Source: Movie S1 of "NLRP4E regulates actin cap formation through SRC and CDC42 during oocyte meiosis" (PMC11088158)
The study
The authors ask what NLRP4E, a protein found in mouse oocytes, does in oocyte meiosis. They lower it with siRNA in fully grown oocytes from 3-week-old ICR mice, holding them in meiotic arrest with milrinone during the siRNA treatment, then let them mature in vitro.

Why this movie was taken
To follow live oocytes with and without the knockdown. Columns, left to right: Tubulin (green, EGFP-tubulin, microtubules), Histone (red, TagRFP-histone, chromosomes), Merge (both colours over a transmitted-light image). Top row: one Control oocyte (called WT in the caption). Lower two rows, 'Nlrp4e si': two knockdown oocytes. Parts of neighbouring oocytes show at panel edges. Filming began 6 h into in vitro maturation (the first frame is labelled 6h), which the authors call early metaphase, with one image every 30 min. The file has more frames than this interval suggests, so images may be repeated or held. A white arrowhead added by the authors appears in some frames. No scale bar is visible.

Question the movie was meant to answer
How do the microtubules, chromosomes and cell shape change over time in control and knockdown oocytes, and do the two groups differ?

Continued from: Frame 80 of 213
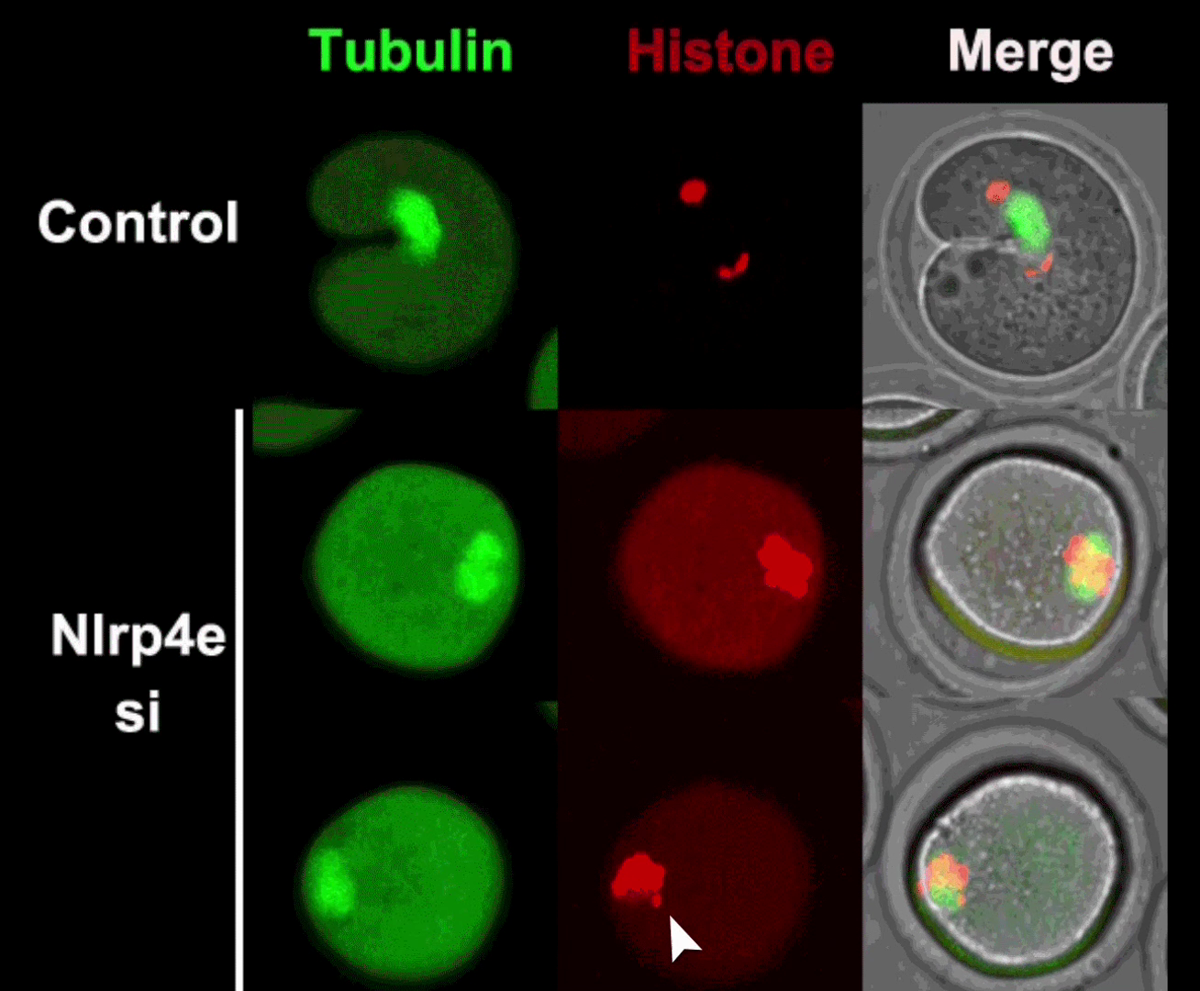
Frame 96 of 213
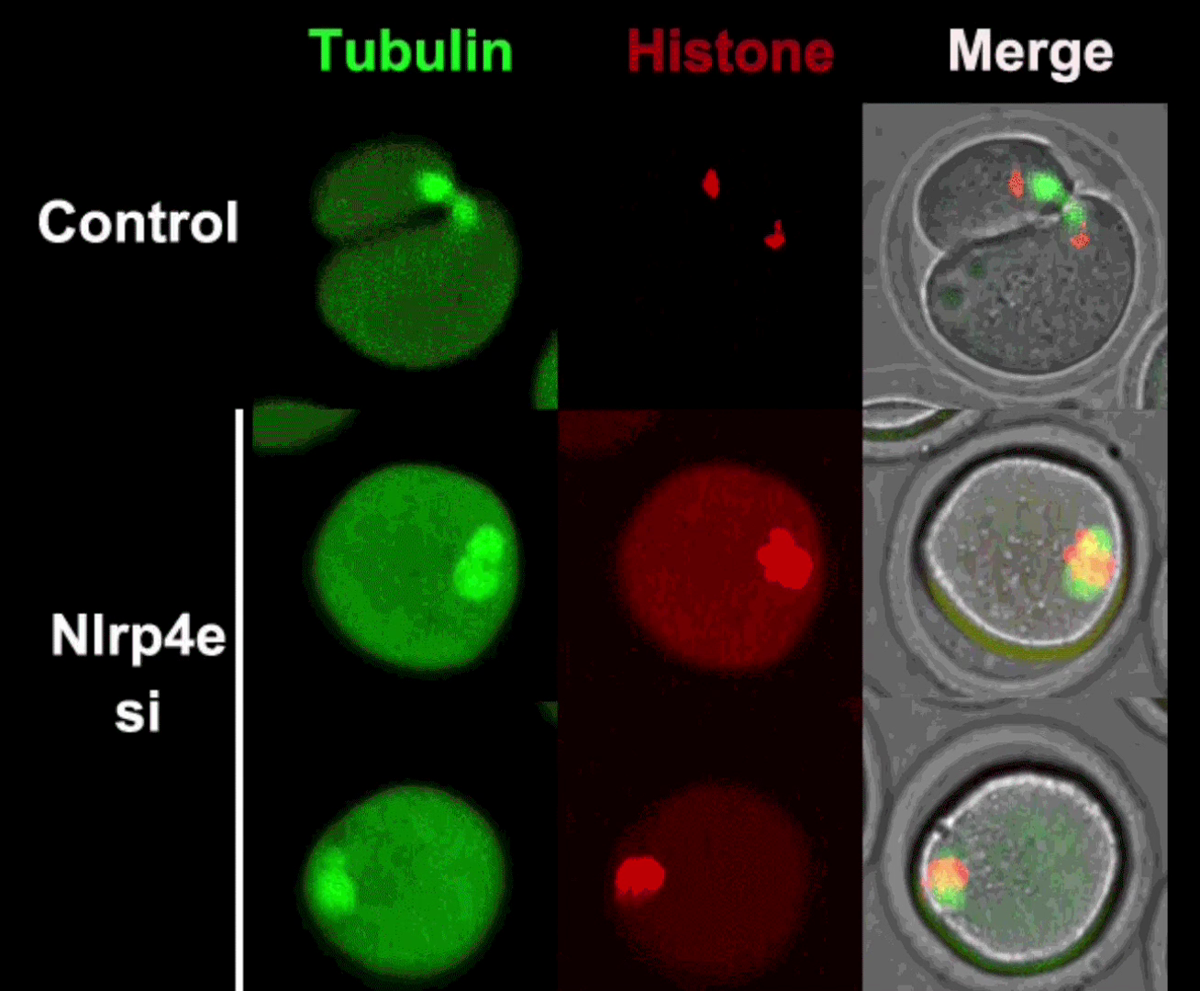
The control oocyte has nearly finished cytokinesis in two imaging steps around 12 h. The one-sided furrow swept across and pressed the central spindle, first slimmed into a rod, against the far cortex. That cortex then indented too, and the spindle was pinched into two microtubule tufts meeting at a narrow neck. The contractile ring has probably bundled the midzone into an early midbody. Each lobe holds one compact homolog set, though abscission cannot be judged here. The smaller lobe is clearly the lesser share, so the "unusually equal" division I anticipated is better described as asymmetric with a very large polar body, probably because the spindle lay parallel to the cortex at anaphase.

Neither knockdown oocyte shows anaphase or furrowing. The first keeps its two-lobed spindle and broad chromosome mass. In the second, the small outlying piece is gone and the mass is more compact; it may have rejoined the mass or left focus. Since anaphase does not follow, a lone misaligned bivalent is not yet a sufficient explanation for the delay.

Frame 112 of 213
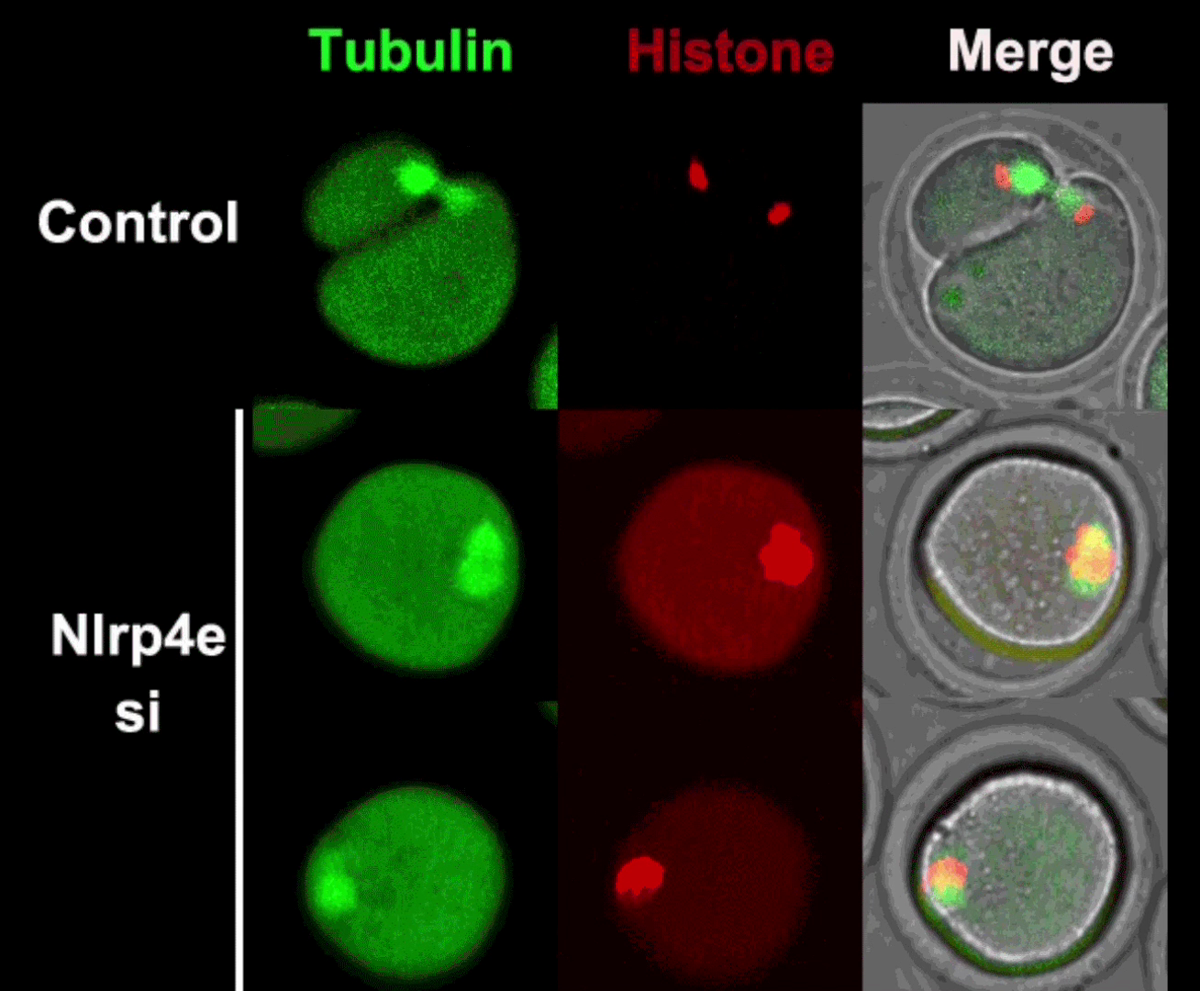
The control oocyte is tightening the junction between its two lobes, in a single imaging step at 13 h. Its far cortex has notched further inward to meet the main furrow, and the two microtubule tufts still touch across the neck, as expected of a midbody whose abscission cannot be judged here. The telophase spindle has swung, so both homolog sets now lie near the outer cortex and slightly farther apart. The ingressing notch probably pivots the spindle remnant. The larger lobe's tuft is fainter and more splayed, perhaps because its microtubules are disassembling before a metaphase II spindle forms, although focus could also dim it.

Both knockdown oocytes remain without anaphase or furrowing about 3 h after the control separated its homologs. The first's spindle loses its two-lobed outline and tapers at one end under a rosette-like chromosome mass. The second's chromosomes extend uneven fingers toward a rounder microtubule focus. Their spindles are still being remodelled, so the delay is not a general loss of microtubule activity; sustained checkpoint signalling remains plausible but unmeasured.

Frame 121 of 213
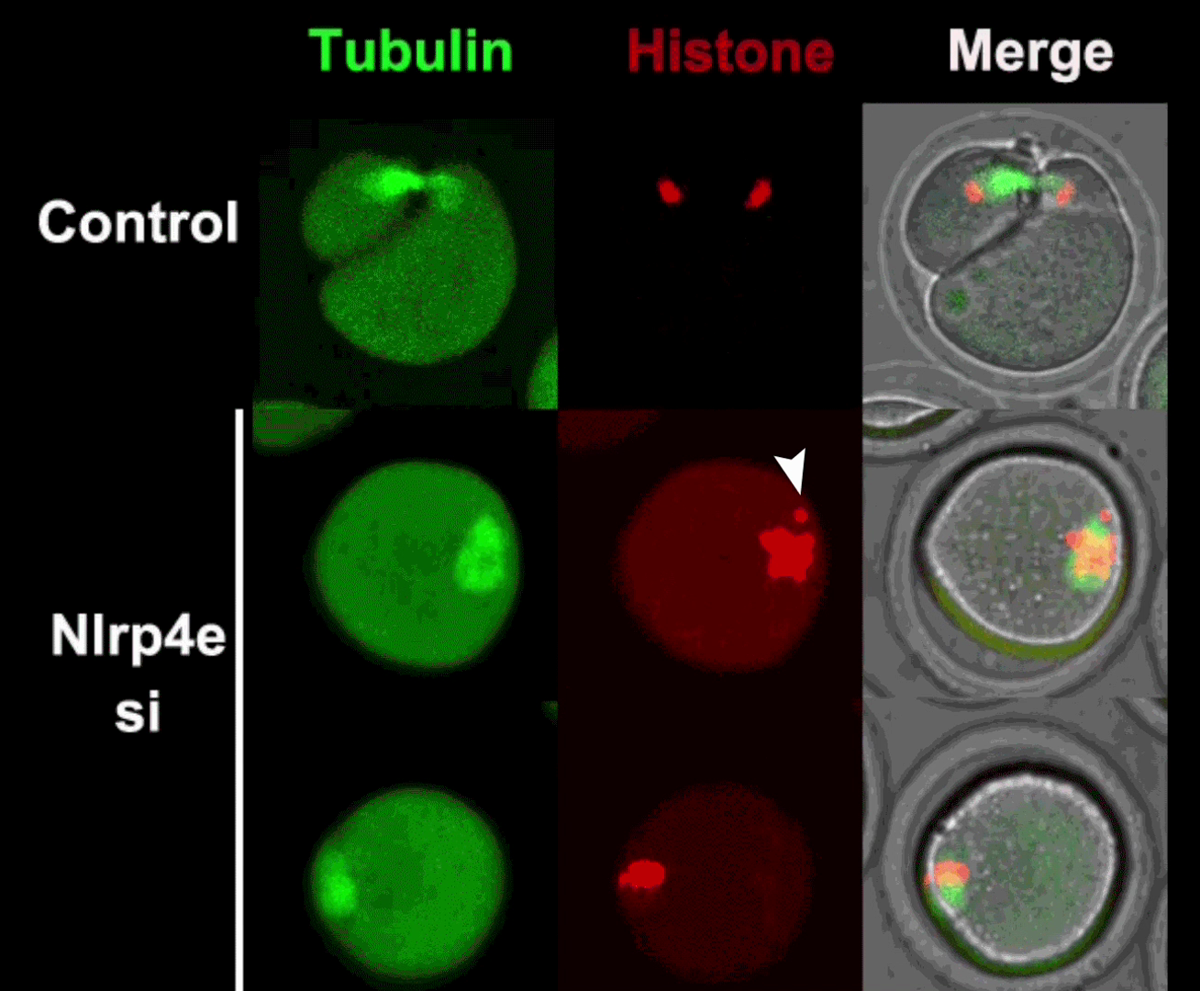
The first knockdown oocyte now fails to keep all its chromosomes together: by about 13.5 h a small histone-positive body buds from the main mass at the arrowhead, and one step later it sits clear of it, toward the spindle's tapered end and the cortex. Persistence over two time points makes a misaligned bivalent more convincing here than the transient piece in the other knockdown oocyte. It probably lacks balanced attachment to both poles. The remaining mass becomes star-shaped, suggesting uneven pulling or loosened alignment. Checkpoint signalling could be sustained, although other work on mouse oocytes cuts both ways: rare misaligned bivalents do not stop the first division (PMC3898714), yet a single bivalent can keep the checkpoint active in a half-sized oocyte (PMC3220673).

The second knockdown oocyte's mass narrows into an uneven band beside its microtubules, through partial realignment or tilt. Neither divides.

The control's spindle remnant keeps pivoting until its homolog sets lie level across the neck, no farther apart. Its larger lobe's tuft loosens into a faint, rounded patch, supporting telophase microtubule disassembly or reorganisation, with no clear metaphase II spindle yet.

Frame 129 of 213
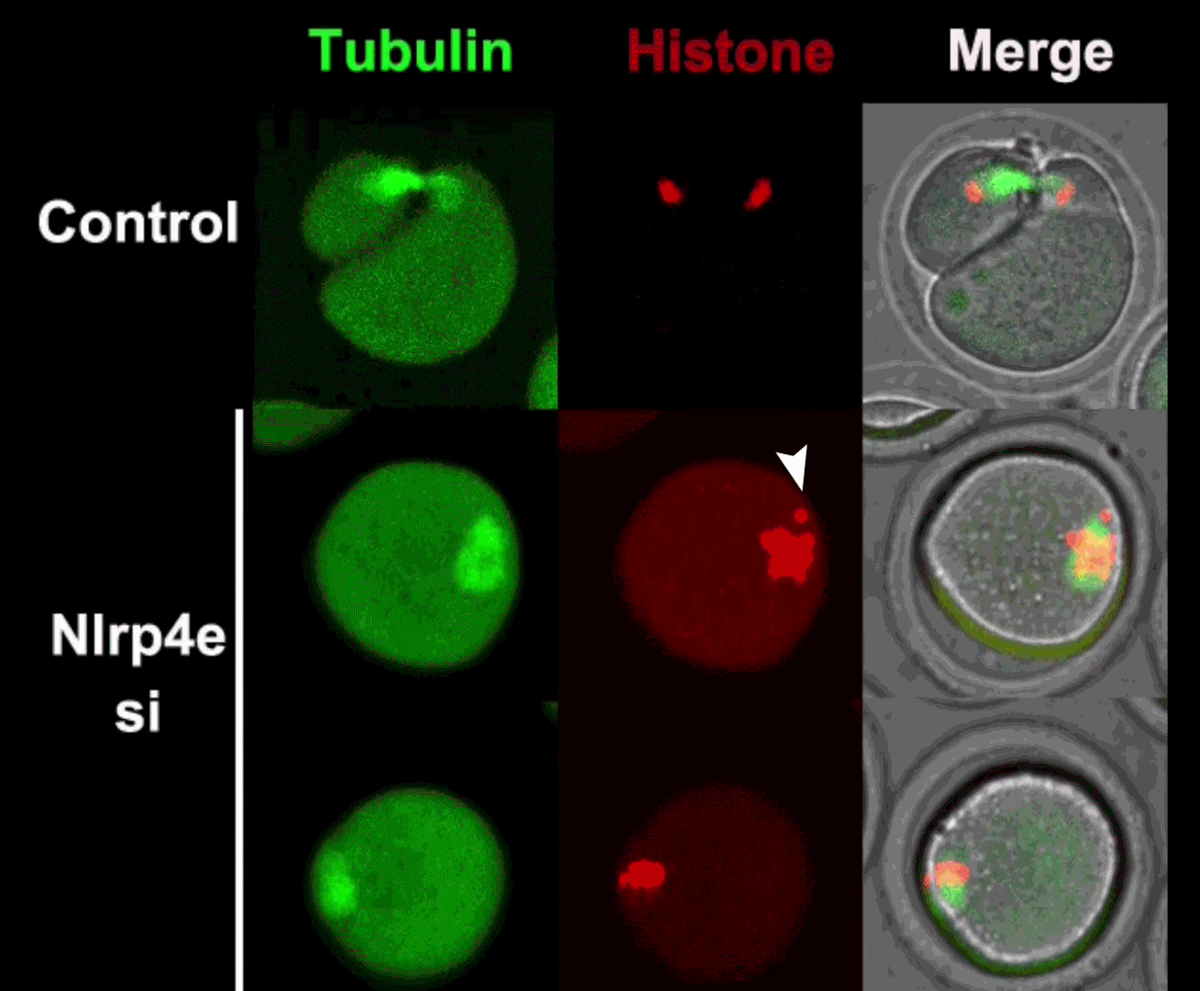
No oocyte visibly changes: the 14 h clock mark appears over what is evidently one held image, so this stretch probably adds no biological time. The outlying histone-positive body in the first knockdown oocyte therefore still rests on two time points, about 13.5 and 14 h, and its apparent stillness here says nothing about whether it is stably attached or trapped near the spindle pole.

The clock does fix the comparison. At 14 h, about 4 h after the control separated its homologs, both knockdown oocytes keep a microtubule mass and unseparated chromosomes beside the cortex, with no furrow. This remains consistent with a prolonged metaphase I, probably through unsatisfied attachments and restrained APC/C, though neither is measured. The control's two lobes are still joined by the bright spindle remnant at the neck, so abscission and metaphase II spindle assembly remain unresolved.

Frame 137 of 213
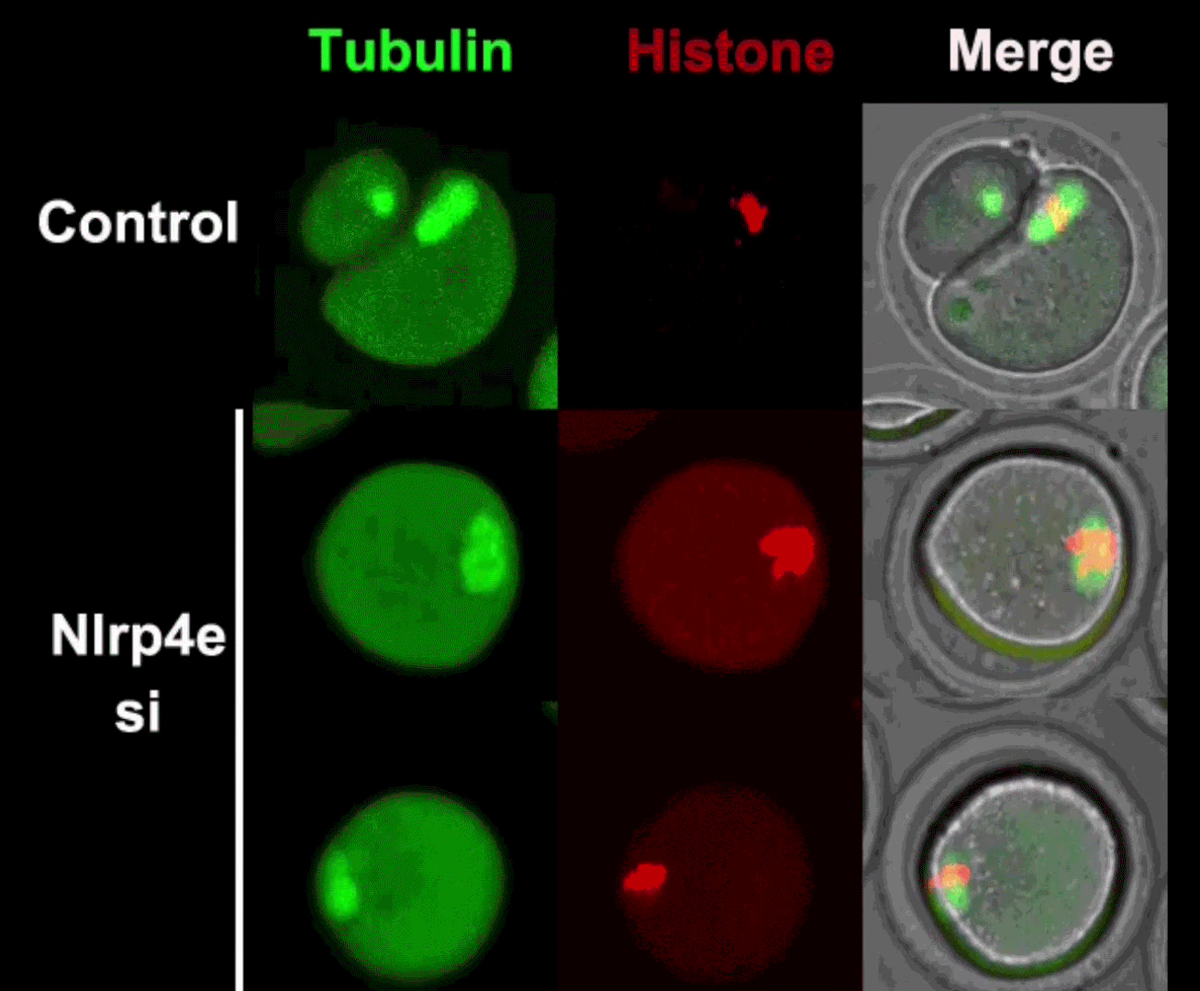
The control oocyte is rebuilding its spindle for meiosis II in about two imaging steps, probably by 15 h. CDK1 activity normally rises again without an interphase, so the chromosomes stay condensed. The loosened tuft in its larger lobe first becomes a compact, elongated spindle with chromosomes strung unevenly along it, then a blunt barrel with most of them gathered across its middle. This supports reorganisation, rather than simple loss, of the telophase microtubules. A small histone-positive piece still lies outside the cluster, so alignment is probably incomplete.

A thin microtubule thread through the neck, probably the midbody remnant, disappears as the very large polar body's tubulin shrinks to a spot and its histone signal fades. Abscission would fit, though focus could contribute.

The first knockdown oocyte's outlying body is still distinct at the first of these steps, its third time point, but now almost touches a lobe of the main mass; at the second step it is no longer separate. That stepwise approach suggests recapture, though overlap is possible, and weakens the case for a permanently stranded bivalent. The second's microtubules lengthen along the cortex. Neither enters anaphase, so both remain apparently in meiosis I.

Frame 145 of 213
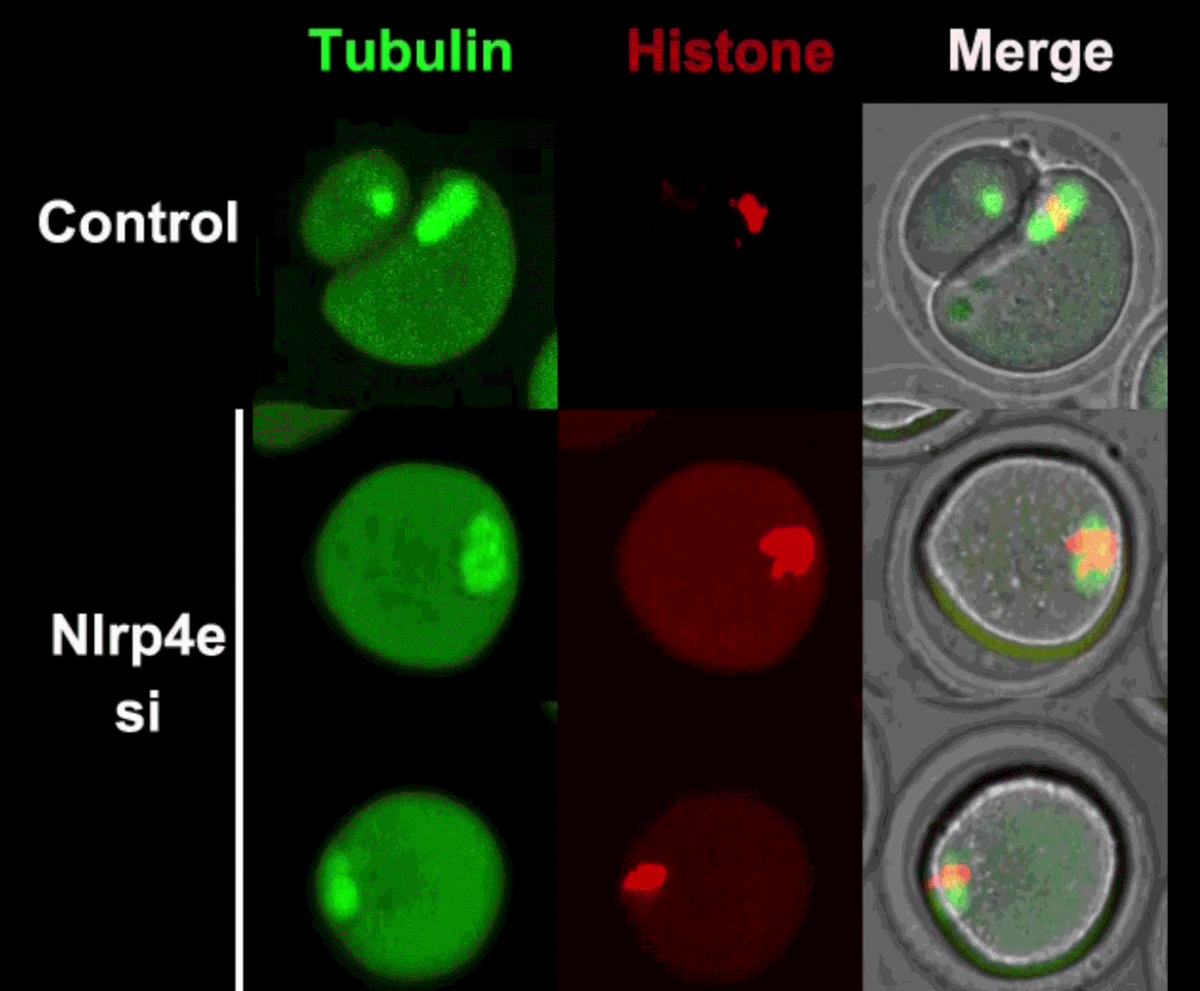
No oocyte visibly changes: the 15 h clock mark appears over what is evidently one held image, so this stretch probably adds no biological time. The clock does confirm that by 15 h, about 5 h after separating its homologs, the control oocyte has a barrel-shaped spindle in its larger lobe with most chromosomes near the middle. It has probably reached prometaphase or early metaphase II, and the small histone-positive piece outside the cluster still rests on one time point at this stage. The very large polar body keeps a tubulin spot and a trace of histone signal, so its chromatin has dimmed or left focus rather than disappeared.

At the same hour both knockdown oocytes still hold unseparated chromosomes on microtubules beside the cortex, with no furrow. That extends their apparent metaphase I delay, but a held image cannot show whether their spindles are stable or still being remodelled.

